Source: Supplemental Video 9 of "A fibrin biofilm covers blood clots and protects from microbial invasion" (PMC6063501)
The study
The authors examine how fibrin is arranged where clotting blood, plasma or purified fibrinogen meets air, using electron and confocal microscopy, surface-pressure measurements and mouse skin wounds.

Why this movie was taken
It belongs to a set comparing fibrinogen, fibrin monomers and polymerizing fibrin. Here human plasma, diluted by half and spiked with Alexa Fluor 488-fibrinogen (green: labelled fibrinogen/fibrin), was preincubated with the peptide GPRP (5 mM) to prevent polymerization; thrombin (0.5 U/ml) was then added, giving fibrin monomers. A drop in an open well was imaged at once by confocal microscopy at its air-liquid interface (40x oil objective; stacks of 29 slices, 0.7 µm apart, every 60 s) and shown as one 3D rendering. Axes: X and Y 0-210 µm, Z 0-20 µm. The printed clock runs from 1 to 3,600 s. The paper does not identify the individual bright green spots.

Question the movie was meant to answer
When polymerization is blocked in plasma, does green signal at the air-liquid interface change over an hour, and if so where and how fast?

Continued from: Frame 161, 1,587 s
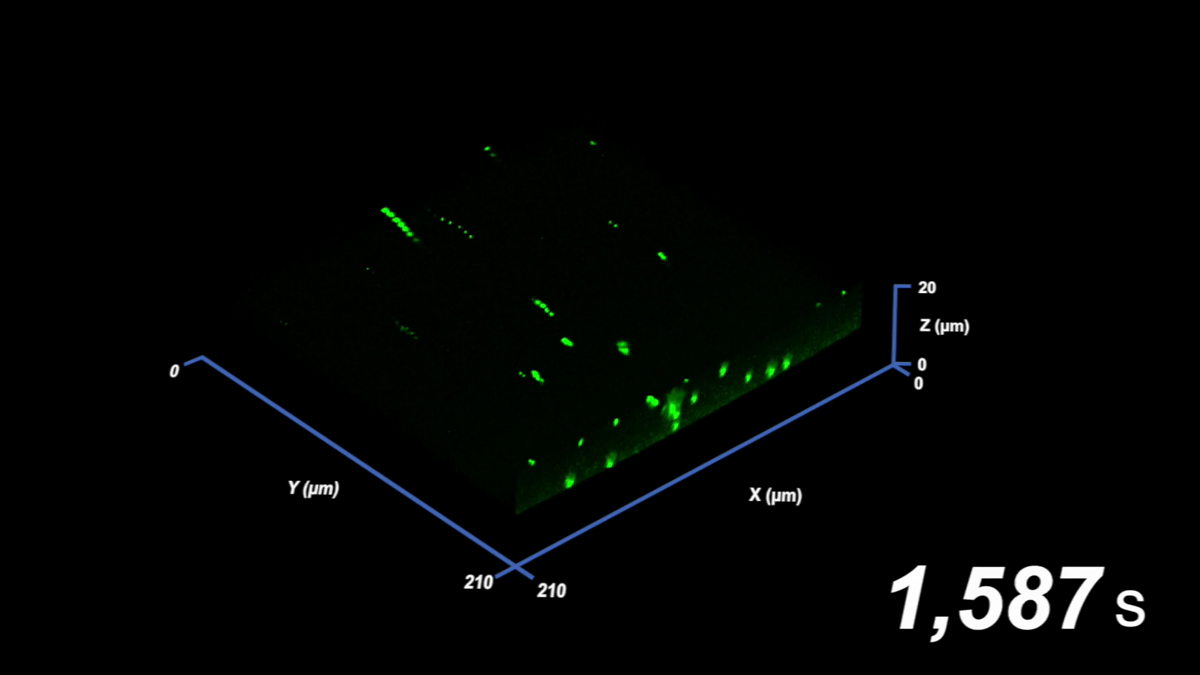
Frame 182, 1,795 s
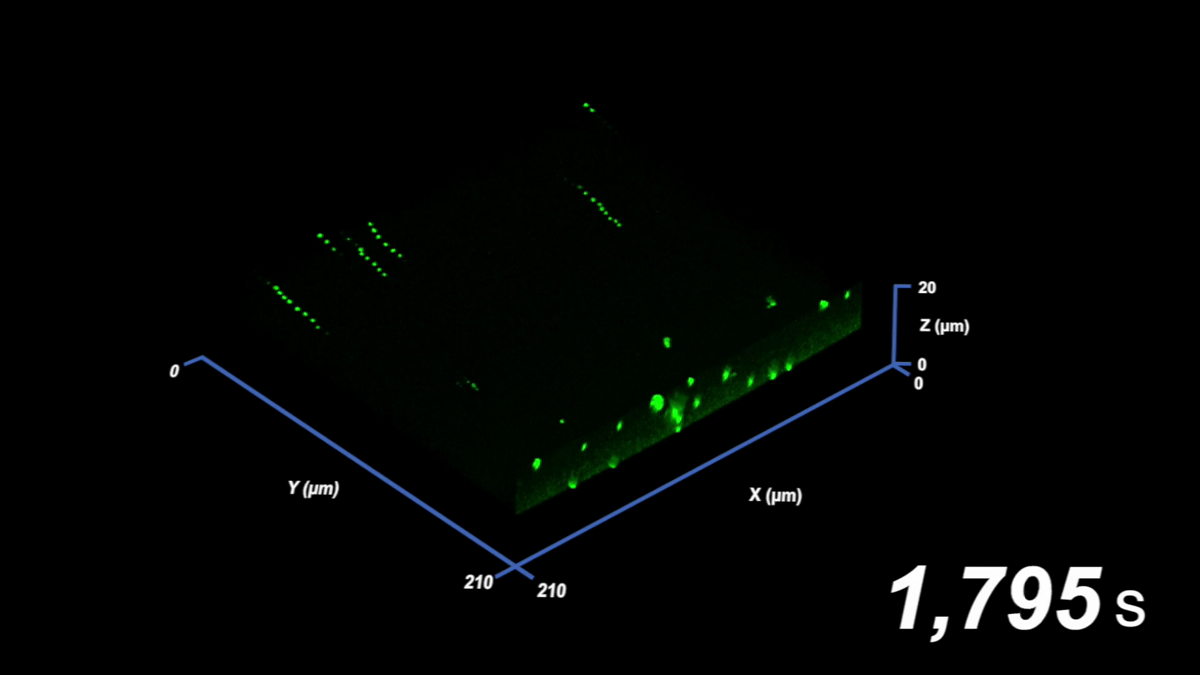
Labelled protein now covers the whole width of the drop's high-Y face at 30 minutes. The signal is more than twice as bright as the interior, four times in the lowest slices, and fades upward. It grows in every stack while the plasma behind it stays dark, so fibrinogen or monomers are probably adsorbing there as a continuous layer without forming fibres.

Retention on that face looks firm: nearly every body in the chain survives all three new stacks, moving about 2 µm together. Particles that arrived piecemeal now move as one layout, which favours a shared support, perhaps this protein layer itself, over slow liquid alone.

Several retained bodies brighten, and one beside the ragged body becomes larger and rounder. It may have captured passing particles or bound labelled protein, but a small focus change could also reveal more of it.

The rest of the plasma still flows. A broad, fuzzy trail reaches roughly 50 µm in the first stack, and thinner trails of 30-40 µm run at low Y in the last, with no fibres, so GPRP's block still appears to hold.

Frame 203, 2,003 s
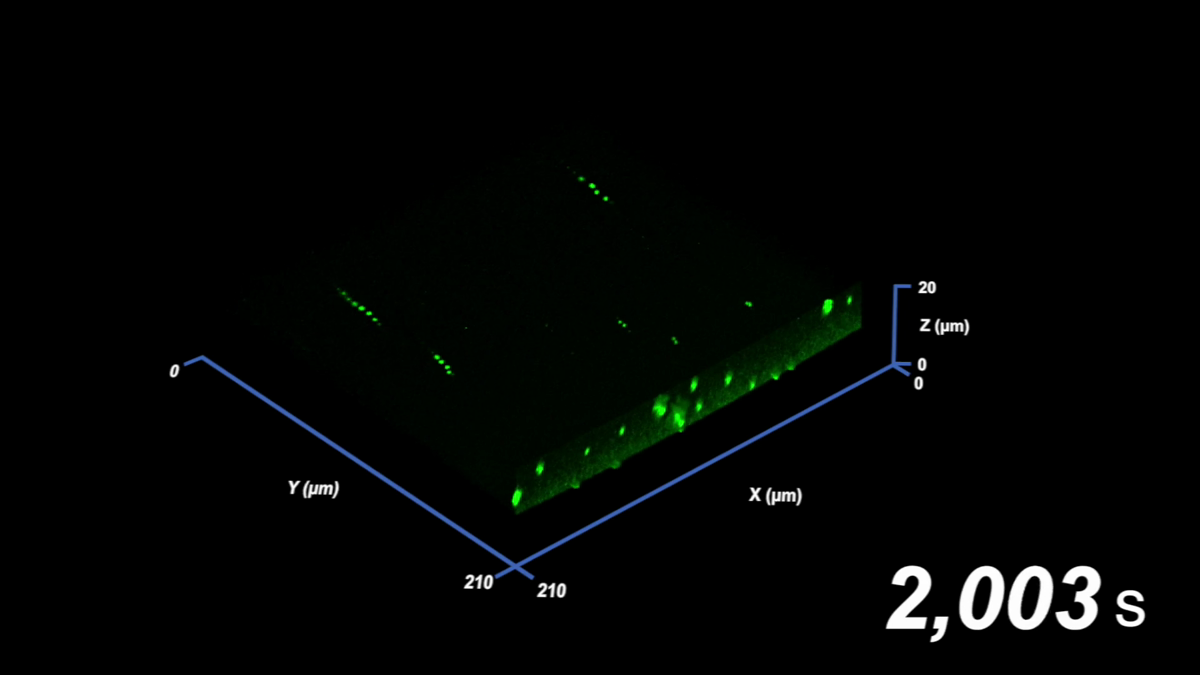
The labelled layer on the drop's high-Y face keeps thickening or filling in at 33 minutes. The face as a whole gains about a fifth in brightness over these three stacks and its lowest slices about a third, while the interior does not change. Monomers or fibrinogen are therefore still arriving, with no fibres among them.

GPRP-blocked plasma beside the layer flows freely. Particles outside the slow zone are replaced in each new stack, and a broad trail reaches roughly 50 µm in the second, so no gel is holding them.

The retained chain keeps its layout and moves only another 1-2 µm. Members at the lower edge of the face flatten and fade as though leaving the imaged volume, which suits slow movement of the whole support, or sample drift, better than dissolution.

The round body I suggested might have captured protein becomes dimmer and more irregular, so sustained growth there now looks unlikely; rotation, loosening or a focus change could explain it. Meanwhile, a body near X = 0 enlarges, and a new one appears at the X = 210 corner and brightens, as particle-by-particle exchange would give.

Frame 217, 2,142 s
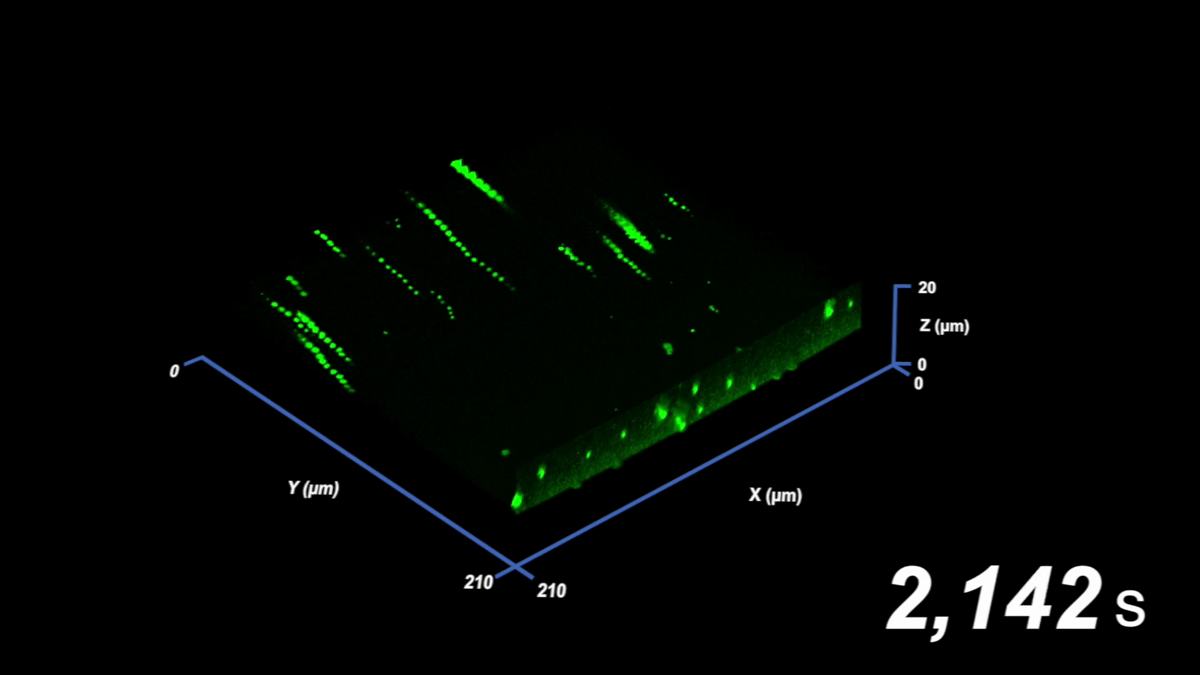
The GPRP-blocked plasma is still liquid at nearly 36 minutes while its high-Y face goes on collecting labelled protein. The diffuse layer there brightens by nearly a fifth in two stacks and is now almost four times as bright as the interior, which stays dark. No fibres grow from it.

Both new stacks contain a different set of drifting particles, and the second holds far more of them, several large enough to leave thick trails. They are probably labelled protein aggregates carried in by the current, since they arrive abruptly. Some may have formed in the drop, but discrete moving bodies are neither fibres nor a monomer film.

The longest trail spans roughly 70 µm, yet its dots are spaced about as widely as those at 2,003 s. Brighter or larger bodies show in more slices, so my earlier use of trail length alone as a measure of flow speed was too simple. A few short trails curve, hinting at local swirls in the otherwise shared current.

The retained chain keeps its layout and shifts by only about 1 µm, while its round and ragged members dim further, giving no sign of sustained growth.

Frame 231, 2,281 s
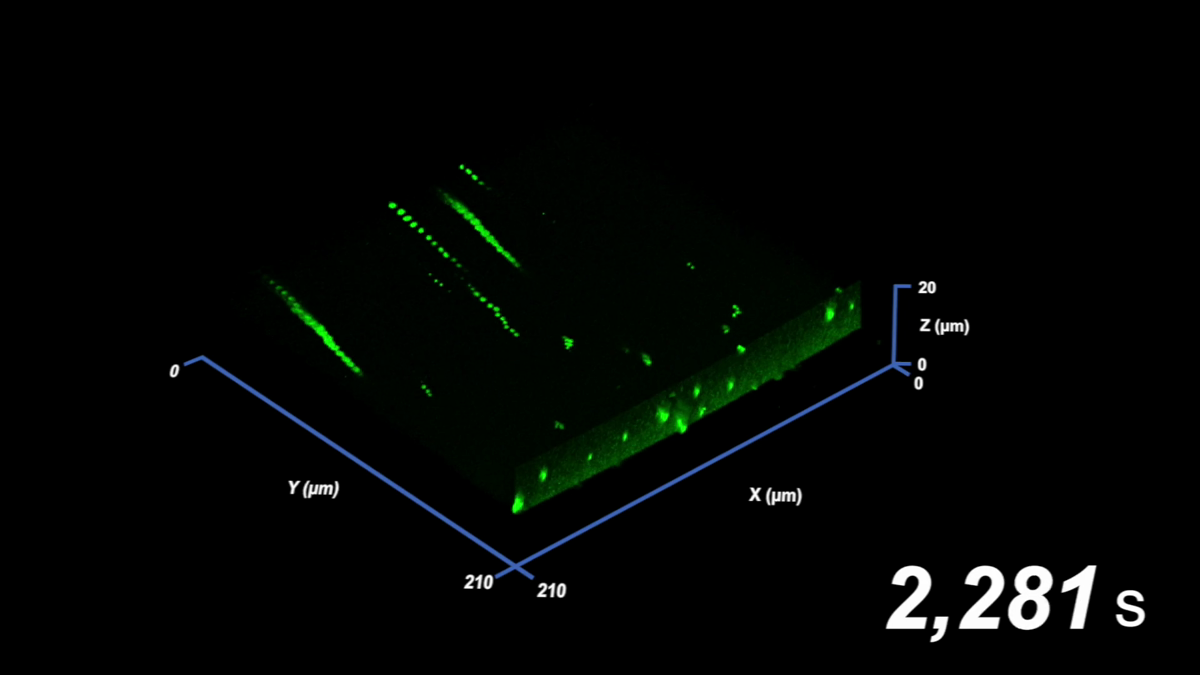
The thrombin-treated, GPRP-blocked plasma remains liquid at 38 minutes, and the burst of large bodies at 2,142 s was another passing batch. The first of two new stacks contains mostly small particles with short trails. The second contains fewer but brighter ones, including two broad trails, the longest reaching roughly 60 µm. Aggregates are therefore still carried through in patches, with no steady build-up of particles in the bulk.

The steady build-up is at the boundary instead. Diffuse label on the high-Y face brightens by another sixth and is now more than four times as bright as the interior, without fibres, as expected if monomers or fibrinogen adsorb there one by one.

Dot spacing, a better guide to speed than trail length, supports the flow gradient. Dots stand widest toward low Y, crowd together toward mid-field, and merge into compact jagged marks nearer the high-Y edge, although differences in depth could contribute.

The retained chain keeps its layout and creeps about 1 µm. A body just inside that edge, faint at 2,142 s, is brighter in both new stacks and may be newly retained or moving into focus.

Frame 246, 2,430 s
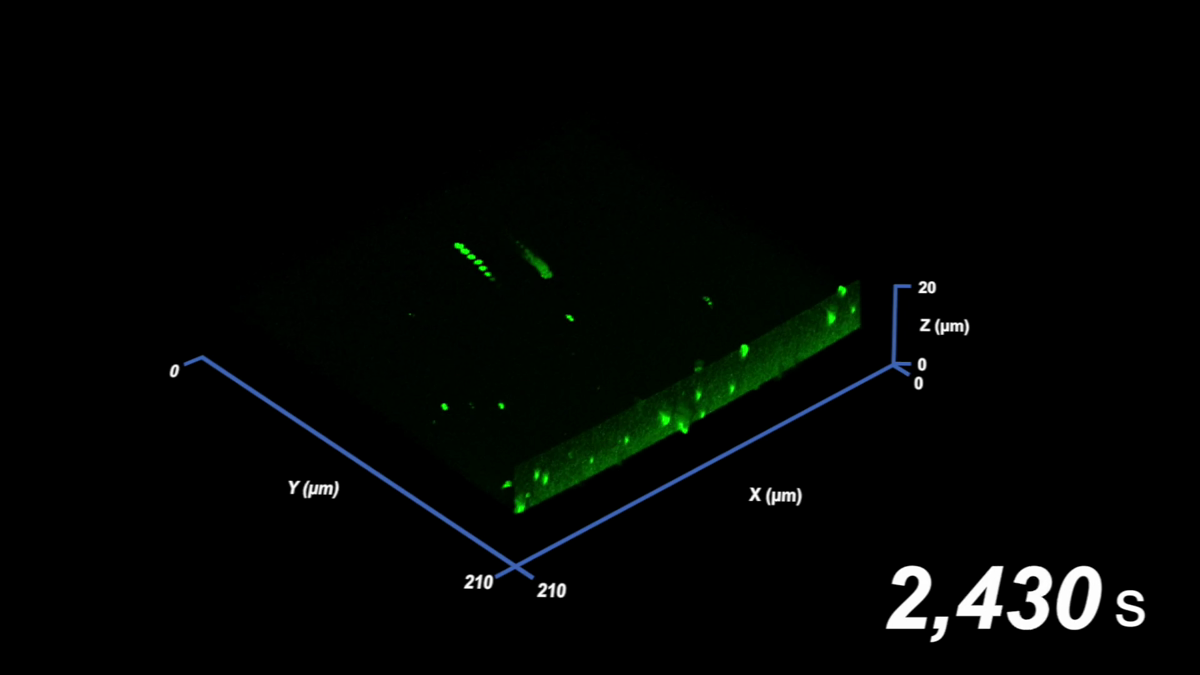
Labelled protein is building up faster on the high-Y face: over the three stacks to 2,430 s the layer brightens by about two fifths, to roughly six times the interior, which is still dark. It spans the full width of the face and remains brightest in the lowest slices, with no fibres in it or beyond it.

The GPRP-blocked plasma still flows at 40 minutes, with different drifting particles in each stack. In the second, three neighbouring rows run side by side at near-constant separation, as expected if parts of one loose aggregate or closely spaced particles ride together. Few particles remain by 2,430 s, and the shorter trails there fit a sparse batch better than a slowing current.

The layer also adds particles singly. Near the X = 210 end, a second body appears beside a retained one in the first stack, and the pair persists through all three. The body just inside the high-Y edge, noted at 2,281 s, also stays and brightens, so retention now looks likelier than passing focus. The older chain keeps its layout, creeping about 1 µm. This capture is local and particulate, unlike the even rise of the diffuse signal.

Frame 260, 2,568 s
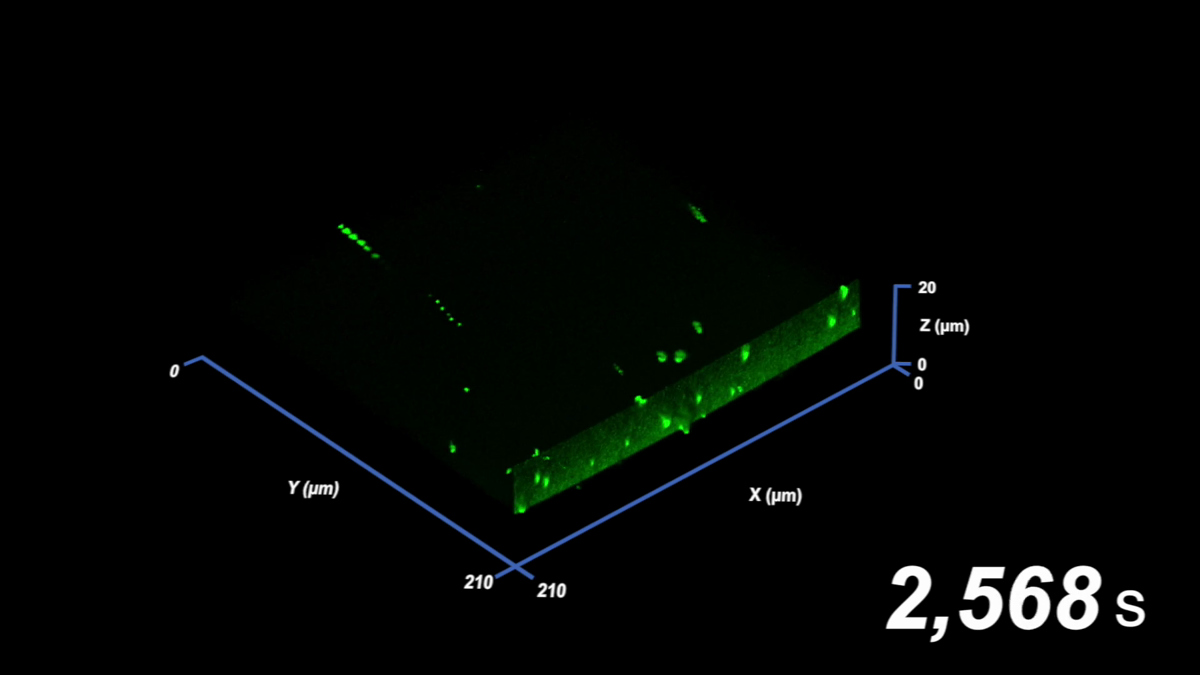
The GPRP-blocked plasma still flows at nearly 43 minutes, so thrombin has not produced a gel that holds the particles. The first of two new stacks contains a richer batch with well-spaced, nearly parallel trails, the longest roughly 40-50 µm; the second contains fewer, mostly in new places. This again looks like patchy traffic rather than growing aggregates.

The high-Y face continues to take up label evenly, brightening by about a seventh, so the layer of fibrinogen or monomers is still growing without fibres. It is clearly continuous along X now, though still weaker toward its upper edge.

The slow zone also exchanges particles. Its main chain and the pair near X = 210 keep their layout, shifting by about 1 µm or less, and a body at the upper edge of the face stays through both stacks. Two fainter bodies present near that face at 2,430 s are gone, however, so holding is selective or reversible. Several compact bodies appear just inside the zone in the second stack; whether they will be retained is not yet known.

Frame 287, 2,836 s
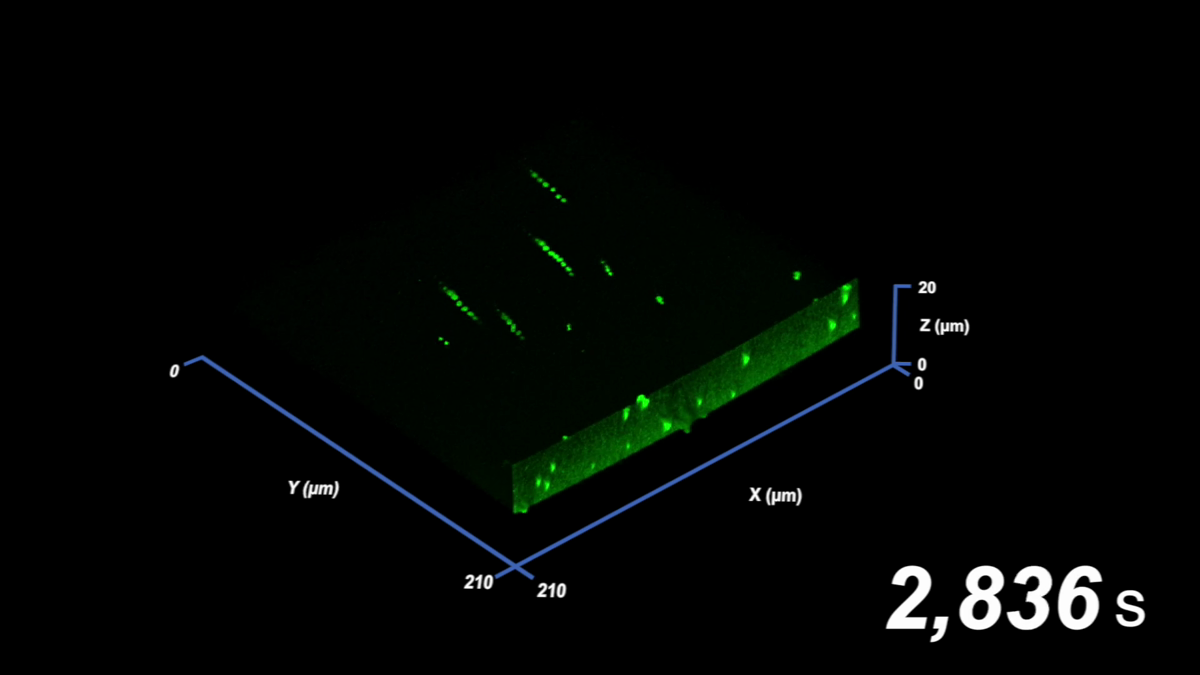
The layer on the high-Y face keeps gaining labelled protein, brightening by about a quarter over three stacks to more than six times the interior at 47 minutes. The plasma behind it remains dark and liquid. Different particles drift through in each stack, with sparse compact ones in the second and nearly parallel trails of roughly 25-30 µm returning in the third. Any monomers thrombin has made have gathered at the boundary, or left fibrinogen to do so, without linking into a gel that stops this traffic.

The compact bodies that had arrived just inside the slow zone at 2,568 s were not retained: they are gone or displaced in the next stack and absent by 2,836 s. Holding seems confined to the labelled face itself. There, the old chain creeps about 1 µm, mainly downward in depth, a third body joins the pair near X = 210, and the body at the face's upper edge becomes larger and brighter, with another now beside it. This could be particle capture, though focus may contribute. Older members at the lower edge fade as if leaving the imaged volume.

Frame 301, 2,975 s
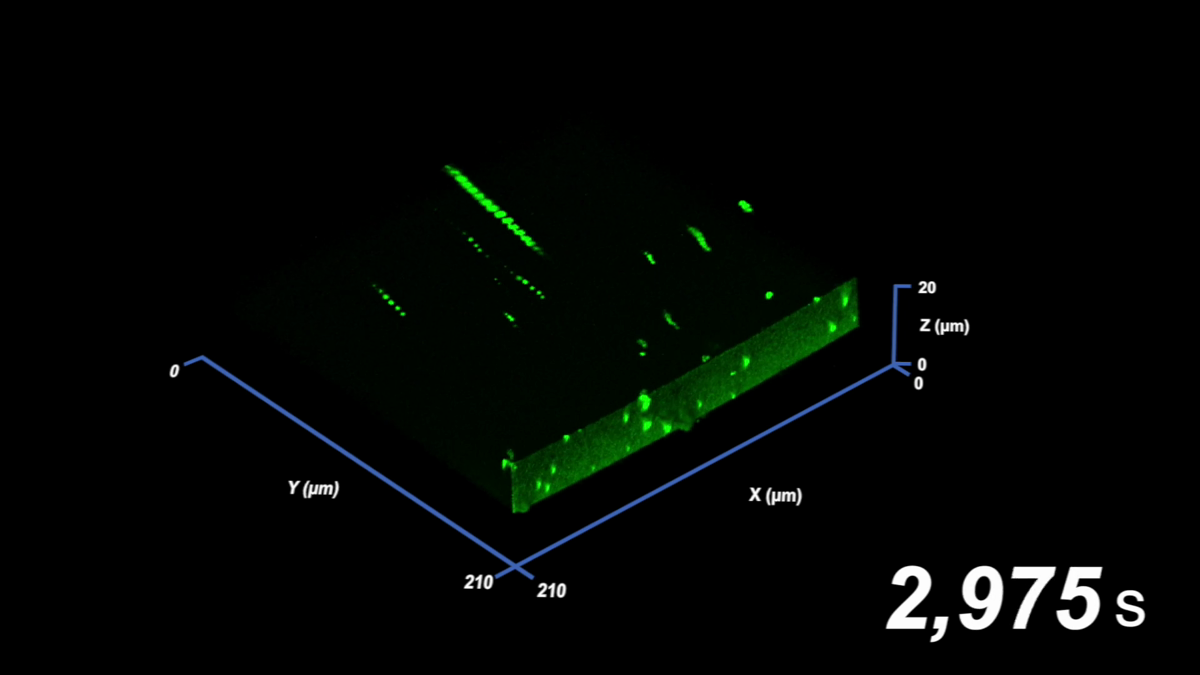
The GPRP-blocked plasma is still liquid at nearly 50 minutes: both new stacks carry different drifting particles, and the second brings a richer batch. One large body leaves a thick trail of roughly 70 µm, too big and too abrupt to be a fibre growing in place. It is probably a labelled aggregate carried by the shared current. Others nearer the slow zone leave short, sometimes curved marks, consistent with the flow gradient.

The labelled layer on the high-Y face brightens by another eighth and extends upward: its upper third, until now barely brighter than the interior, more than doubles. Fibrinogen or monomers are probably still adsorbing there, although a small tilt or shift of the boundary could also reveal the upper part.

The face gains particles too. A small two-lobed body appears beside the enlarged upper-edge body in the first stack. By the second it has gone from that place and a bright body lies just below, perhaps the same particle repositioned or a new arrival. A small body at the X = 210 corner grows into a loose cluster, as if capturing others, though focus may contribute. The older chain mostly keeps its layout, creeping less than about 1 µm.

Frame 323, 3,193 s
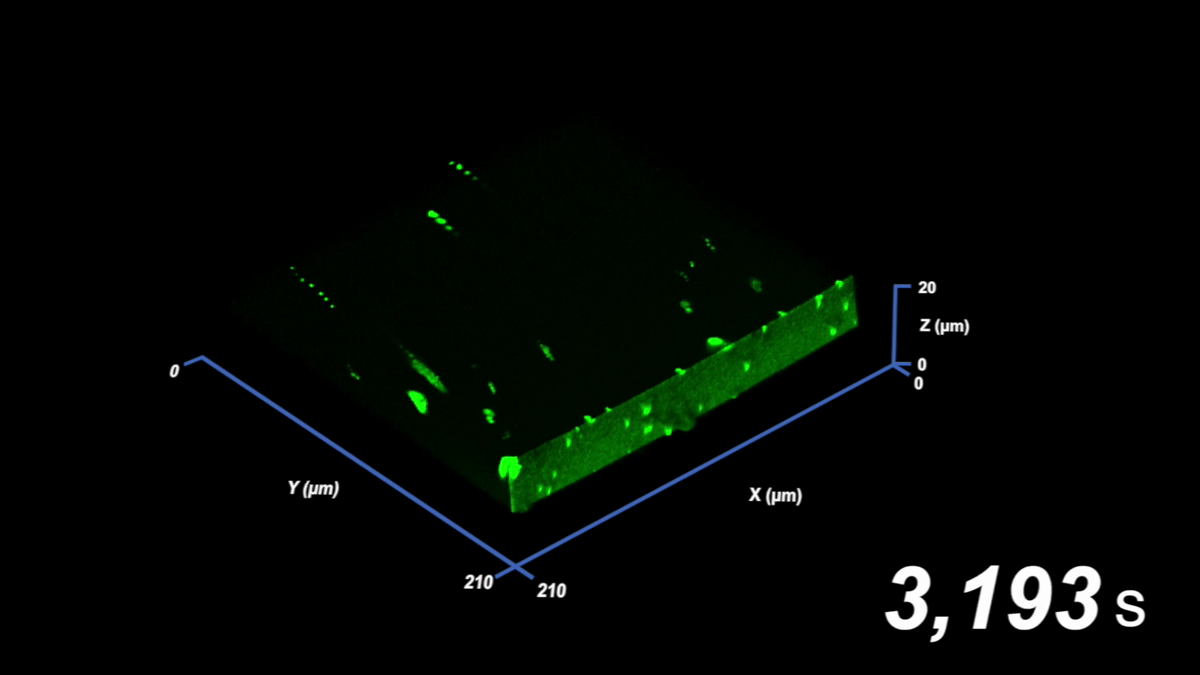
Labelled protein now reaches the top of the high-Y face. Over four stacks the layer brightens by more than a third, to about nine times the interior, and its upper third triples, so the sheet covers almost the whole face at 53 minutes. It stays free of fibres, and the GPRP-blocked plasma around it still flows.

The face also gathers larger clumps. At the X = 210 corner, the loose cluster noted at 2,975 s enlarges over successive stacks into a compact bright body roughly 10 µm across. Nearby retained bodies do not brighten with it, so a general focus change is unlikely. It has probably captured passing aggregates, although a clump sliding in from outside the imaged volume could look similar. Another bright body arrives just inside the face and stays into the last stack, with more small ones along the upper edge. The enlarged upper-edge body I followed shrinks or departs, so holding remains reversible.

Elsewhere, particles are replaced in each stack: trails reach roughly 60 µm at 3,084 s, then several broad, slower-looking bodies enter by 3,193 s.

